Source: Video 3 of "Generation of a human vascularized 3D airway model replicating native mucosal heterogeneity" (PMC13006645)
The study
The authors give a protocol for growing primary human airway epithelial cells on a fibrin hydrogel containing primary endothelial and stromal cells, in a 12 mm cell culture insert. Cultures are kept submerged for 7 days, then at air-liquid interface for 28 days.

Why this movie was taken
It is the assay of mucociliary clearance in the mature culture. Fluorescent 0.5 µm beads (green) are put on the apical surface, excess suspension is removed, and the surface is filmed from above with an upright fluorescence microscope at room temperature. The cells themselves are not labelled. Panel A: low magnification view that seems to cover most of the insert (scale bar 1000 µm). Panel B: higher magnification field (100 µm). Panel C: bead tracks from Fiji TrackMate, apparently of the field in B, coloured by mean track speed (cyan slower, yellow-green faster; 80 to 160 µm/s; scale bar 100 µm). The printed clock runs from 0 to 10 s. The file has no caption.

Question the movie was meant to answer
Do beads on the culture surface move, and if so, how and how fast at different positions?

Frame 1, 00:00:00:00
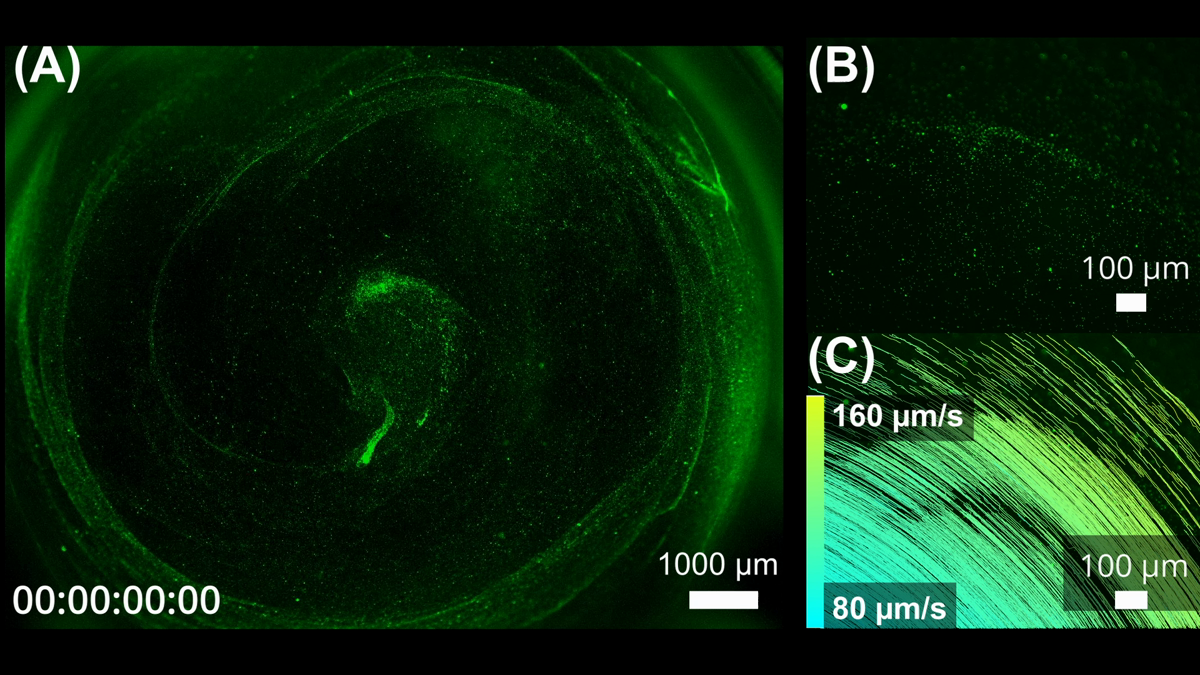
The system is a human airway epithelium rebuilt on a fibrin gel containing endothelial and stromal cells. In a mature airway epithelium, secretory cells release mucus and multiciliated cells beat beneath it in a thin periciliary liquid; each cilium sweeps forward extended and recovers bent, so liquid and mucus move in one direction. Net transport over millimetres requires many cells to align their beat, which planar polarity and flow itself help establish. In the airway this carries trapped particles toward the throat, but an insert has a closed wall and no exit, so a coordinated sheet can only recirculate its load. Cells and cilia are unlabelled here, so the 0.5 µm beads report the movement of surface fluid and mucus, and ciliary beating must be inferred.

The beads already lie in curved bands around a dense central hook and streak, with further arcs near the rim, as expected if the surface had been swirling before filming began. The dense streaks are probably beads caught in mucus. One still cannot show motion or its direction, but the precomputed tracks are nearly parallel arcs, slower on the inner side of the curve and faster outside, which suggests rotation coordinated across many cells.

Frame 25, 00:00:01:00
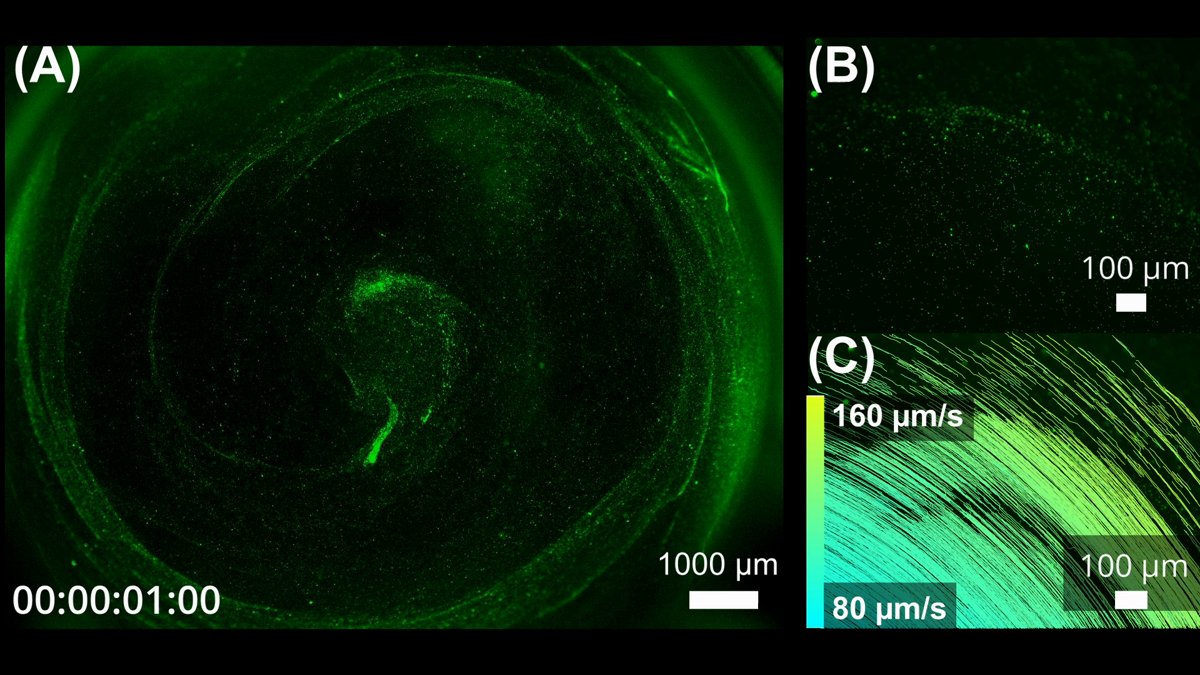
The surface layer is turning counterclockwise as seen in this view, which confirms the rotation suggested by the tracks. In the higher magnification field, the bright bead and the curved bead band travel together along the arc, covering roughly 100-120 µm in one second, in line with the tracked speeds. Near the centre of the insert, the dense streak below the hook keeps its shape while its lower end swings by about 100 µm in the same rotational sense, so it probably behaves as a cohesive mucus raft rather than as separate beads.

The bright bead advances evenly, without visible pauses or reversals. Airway cilia generally beat several times a second, so this smooth transport probably averages many strokes from many cells. Uniform drift would not produce curved paths, and leftover swirl from pipetting should die out quickly in a thin viscous film, so continuing ciliary drive is the likeliest cause. Beside the wall, a branched bundle of bright strands slides along the rim by about 260 µm in this second, so the circulation reaches close to the edge. The long strand next to it does not move, perhaps because it is anchored at the wall.

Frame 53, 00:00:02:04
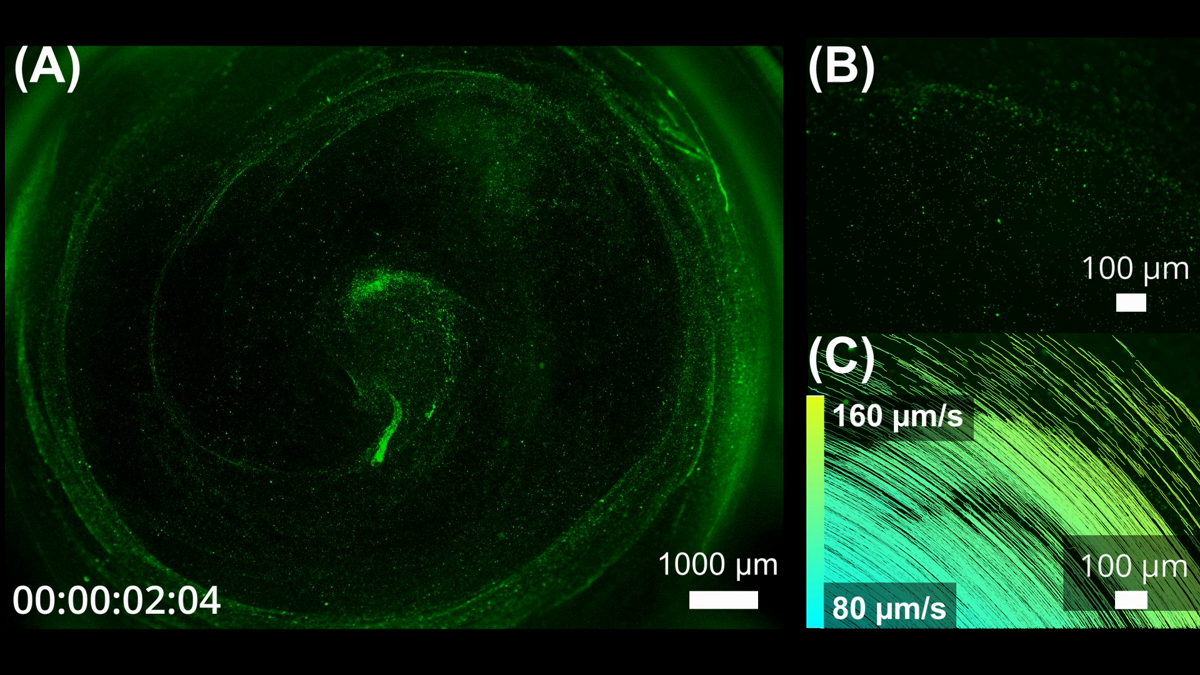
The ciliated sheet keeps driving the surface layer at a steady rate. In the higher magnification field, the curved bead band and a pair of beads travel together by roughly 120 µm in about 1.2 s, or about 100 µm/s, with no visible stall or slowing. That steadiness fits continuing ciliary drive, although two seconds cannot by itself rule out slowly decaying flow. The assay is done at room temperature, and since airway cilia generally beat more slowly in the cold, transport at body temperature would probably be faster.

Around the centre, the raft's lower end swings by about 100 µm while the hook shifts much less. If both turn about a point between them, the raft would need roughly two minutes per turn. Mucus near the pivot is pushed in opposing directions by cells on either side, so it can turn but hardly travel, which would let it collect there. Beside the wall, the branched bundle slides on along the rim at about 270 µm/s, as a load carried by the circulating layer would, while the long strand next to it stays fixed and is probably anchored.

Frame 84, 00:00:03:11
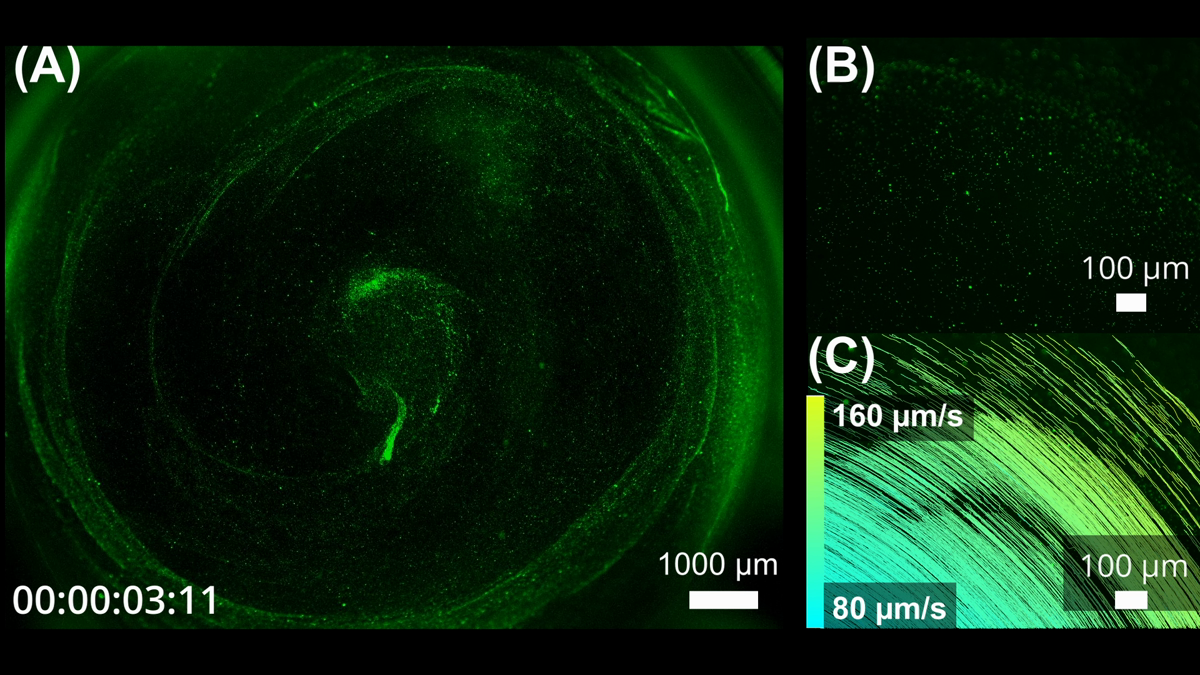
The epithelium is turning its surface layer at the same pace. In the higher magnification field, the bead band moves farther along its arc at a rate still near 100 µm/s. After more than three seconds there is no visible slowing, so leftover swirl from bead loading is a weaker explanation than cilia that keep beating.

The central raft now shows how speed changes with distance from the pivot. Its outer tip swings roughly 125 µm in 1.3 s, the bend nearer the centre about 85 µm, and the hook's bright part only about 45 µm. A small bead clump beside the raft moves the same way as the tip. The tracks also speed up outward, so the inner layer may turn almost as one body, as a cohesive mucus gel pushed by many cells would; looser fluid could rotate similarly.

A round spot and a hazy patch stay put while beads move around them, so the circulation is not stage drift. Both probably lie outside the moving layer.

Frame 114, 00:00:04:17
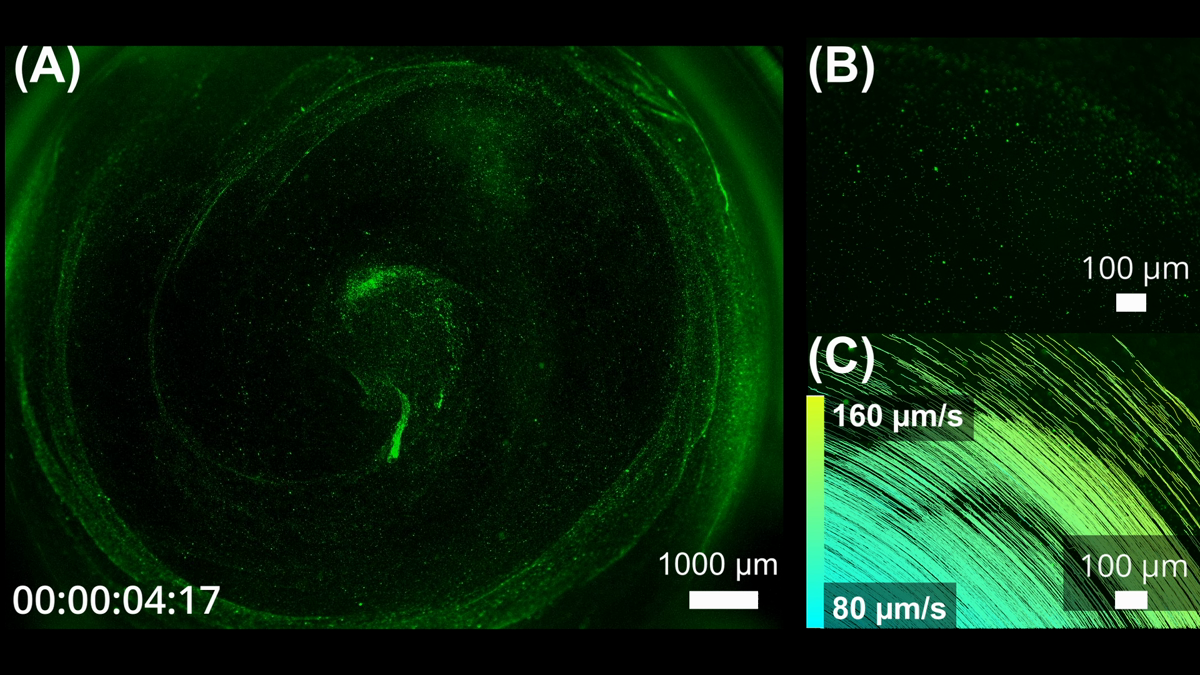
The epithelium keeps its surface layer circulating at an unchanged pace. Beads in the higher magnification field still travel along their arcs at roughly 100 µm/s, and the central raft advances steadily, its outer tip moving about 110 µm in 1.25 s. More than four seconds without a visible slowdown further favours continuing ciliary drive.

The raft and the bead clump beside it turn together with little change in shape or spacing, so shear between them is small. They may share one mucus gel that pools the push of many ciliated cells beneath it.

The hook's bright part shifts only about 45 µm, to the opposite side from the raft, so the pivot lies between them and nearer the hook. That small shift is what a single turning body would show so close to its pivot. Hook, clump and raft therefore fit one rotating layer, and nothing here requires tethered mucus or weakly beating cells beneath the hook.

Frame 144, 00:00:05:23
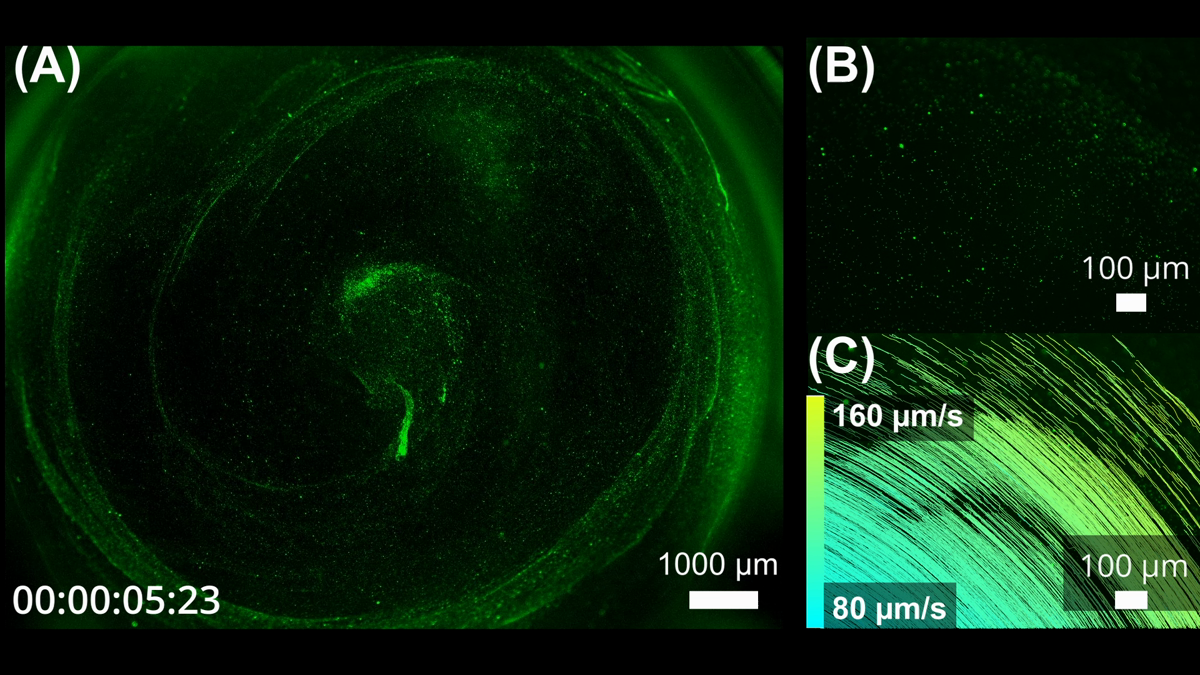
The epithelium keeps turning its surface layer steadily. In the higher magnification field, a bright bead covers about 130 µm in 1.25 s, still a little over 100 µm/s, with even progress and no pause. Sustained ciliary drive remains the likeliest explanation.

Around the centre, the raft tip advances roughly 120 µm, mostly sideways and slightly upward, while the neighbouring bead clump climbs more steeply. Those diverging directions narrow the pivot to the space enclosed by the hook. One mucus gel turning almost as a single body, at roughly two minutes per turn, could account for hook, clump and raft together. Beside the wall, the branched bundle has slid farther along the rim at about 260 µm/s, while the long strand it passes stays in place. Cells across several millimetres would then share one rotational pattern, although their individual beat directions remain unseen.

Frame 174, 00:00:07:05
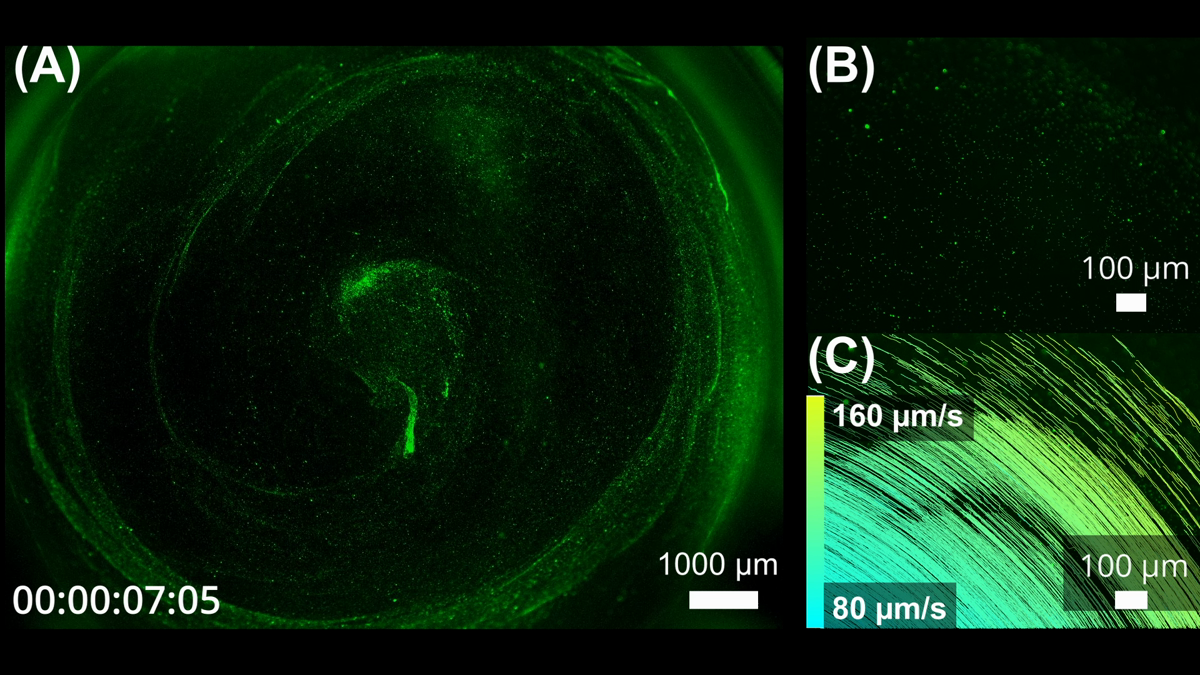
Ciliated cells appear to drive the surface layer almost to the edge of the insert, not only around its centre. A pair of bright beads in the outer band, lower left, travels steadily along the rim by about 270 µm in 1.25 s, very roughly 200 µm/s, whereas the raft tip covers about 130 µm. Fluid spun only from the middle should slow outward toward the stationary wall, so cells beneath this outer band are probably pushing too, in line with their neighbours.

The hook shifts slightly left while the raft moves right and the bead clump climbs, which supports a pivot between them. The rim pair, about 4.5 mm from that pivot, moves about as fast as a rigid disc turning with the raft would carry it. The near one-body picture therefore extends well beyond the central mucus. The branched bundle beside the wall has been carried almost out of view, leaving the fixed long strand behind. In the higher magnification field, a bead pair still moves at a little over 100 µm/s, without slowing.

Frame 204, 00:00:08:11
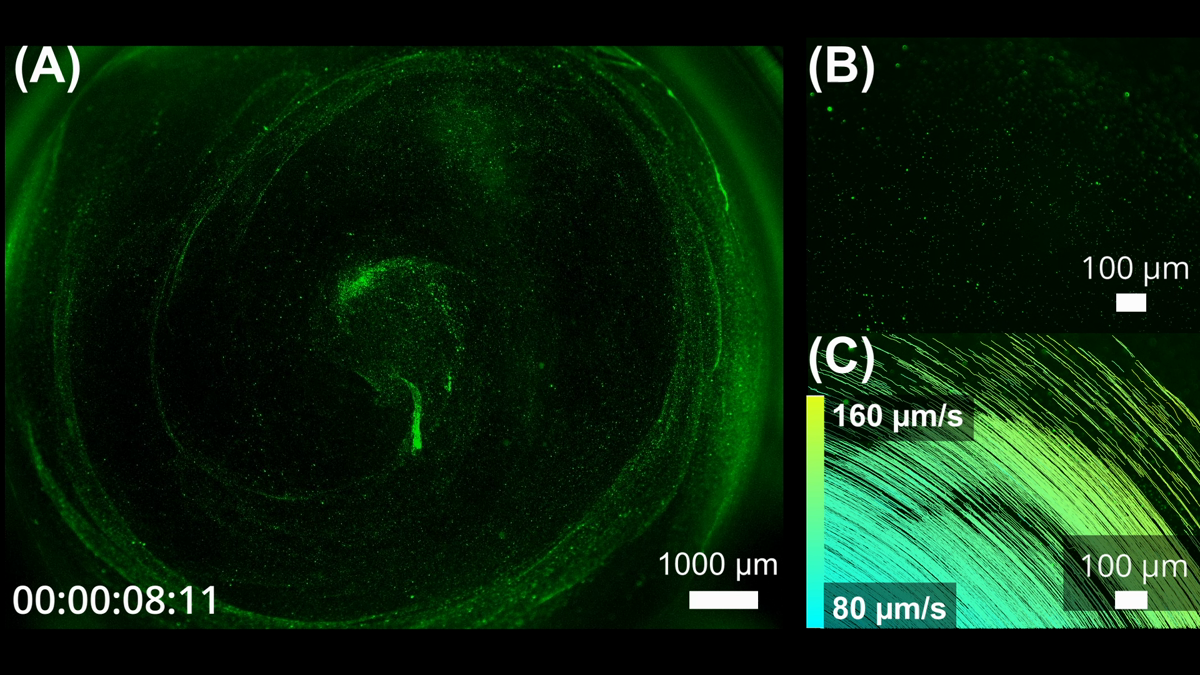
The ciliated sheet keeps the whole surface layer circulating at an unchanged pace. The rim pair covers roughly 280 µm in 1.25 s, the raft tip roughly 120 µm, and beads in the higher magnification field still move at about 110 µm/s. Rim and raft turn at the same angular rate.

The thin bead arc left of and below the centre shows how particles are carried. A brighter stretch of beads slides along its lower part toward the raft, and the arc itself turns with the layer. Because it winds inward in the direction of rotation, each wider part takes the place of a narrower one, and its lower part creeps outward by very roughly 60 µm. The arc is therefore a pattern of beads being carried round rather than a fixed path leading inward. Its shape could record earlier winding, when an inner layer turned faster, or the way the beads were loaded. It gives no sign of an inward drift feeding the central mucus.

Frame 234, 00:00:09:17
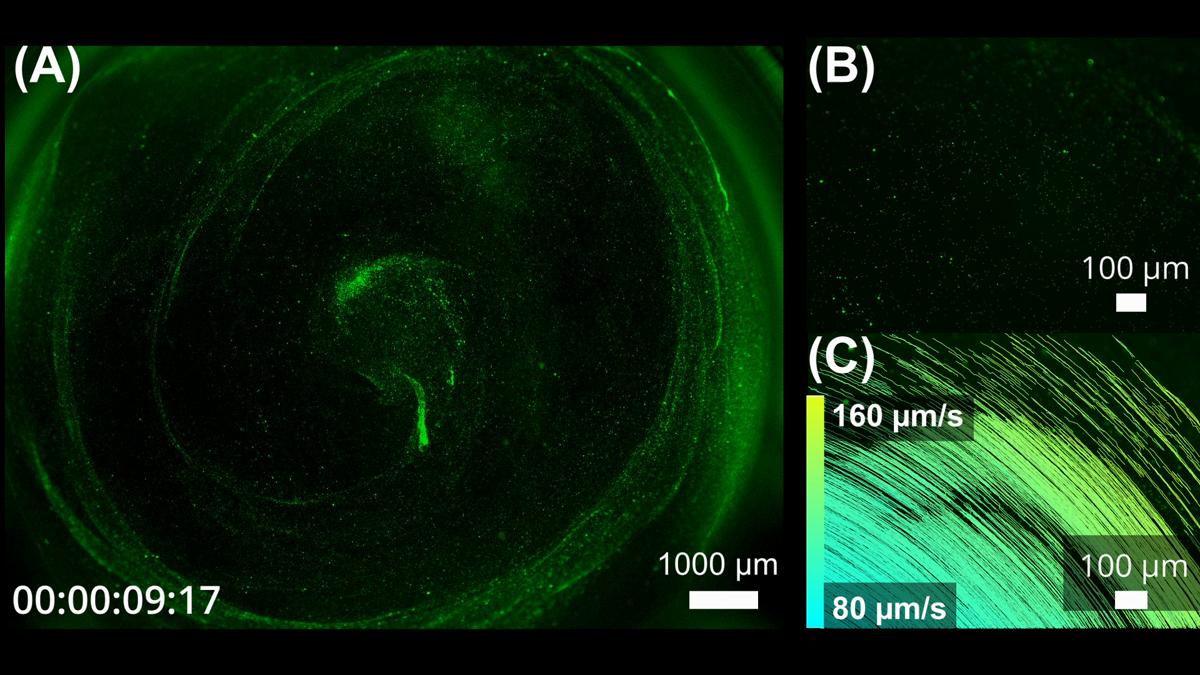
The epithelium ends almost ten seconds of recording still circulating its load, without visible slowing. Speed rises with distance from the pivot: the raft tip, about 2 mm out, moves at roughly 95 µm/s, beads along the bead arc, about 3 mm out, at roughly 145 µm/s, and the rim pair, about 4.5 mm out, at roughly 225 µm/s. All three give a similar angular rate, a little over two minutes per turn, so near one-body rotation extends well beyond the central mucus.

If each ciliated patch simply set the same local fluid speed, the outer layer would not move faster. A cohesive mucus layer probably pools the cells' push, although better aligned or denser cilia farther out could also contribute. Shear concentrates at the edge: beside the wall strand, rotation keeps its rate to about 5.3 mm out and is almost gone a few tenths of a millimetre farther. Such even rotation would not wind up the inward-curving arc, so that arc more likely records earlier flow or bead loading.

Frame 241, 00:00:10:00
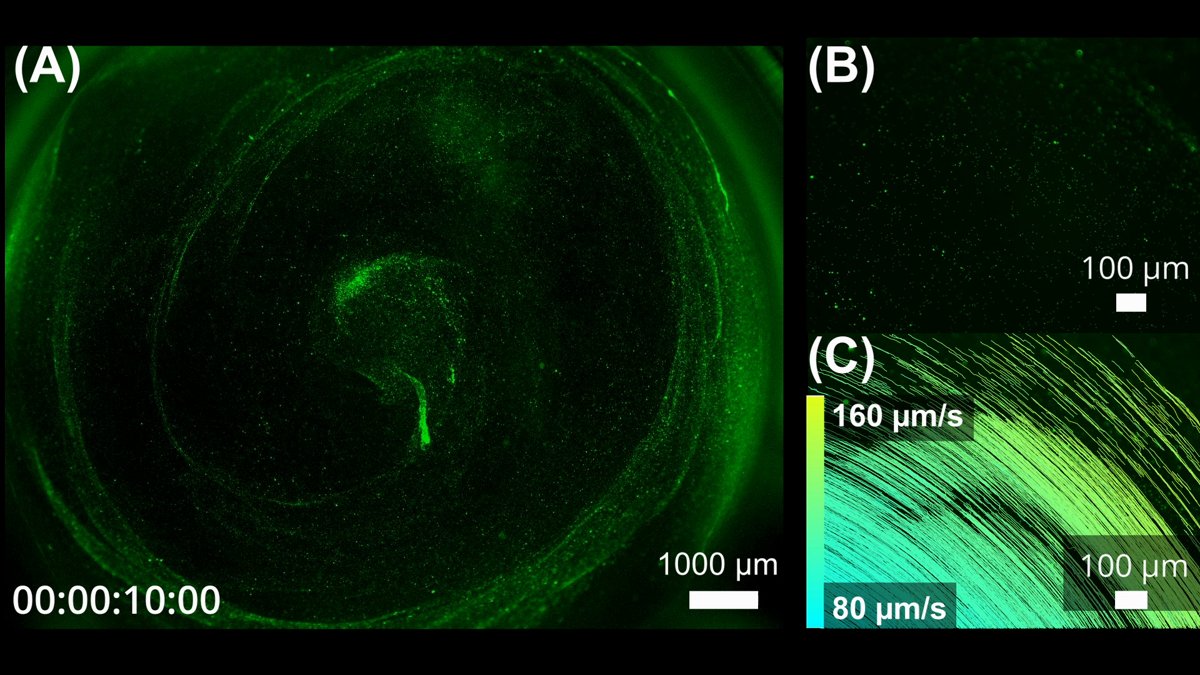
The epithelium's surface layer has no time to do anything new in this last 0.3 s. The raft tip moves on by only a few tens of micrometres at most, too little for a fresh speed estimate, and the raft and hook keep their shape.

Over the whole clip, beads do move, in one shared rotation whose speed rises from near zero at the pivot to about 240 µm/s near the rim. In a thin watery film, stirring would normally die out within a second or so, so steady motion for ten seconds supports continuous ciliary drive. Evaporative or thermal currents would not readily make a single one-way vortex, but a culture with stopped cilia would be the direct test.

At roughly two minutes per turn, we watched less than a tenth of a circuit. The movie therefore shows coordinated transport, while the vortex's long-term stability and each cell's beat direction remain unseen.

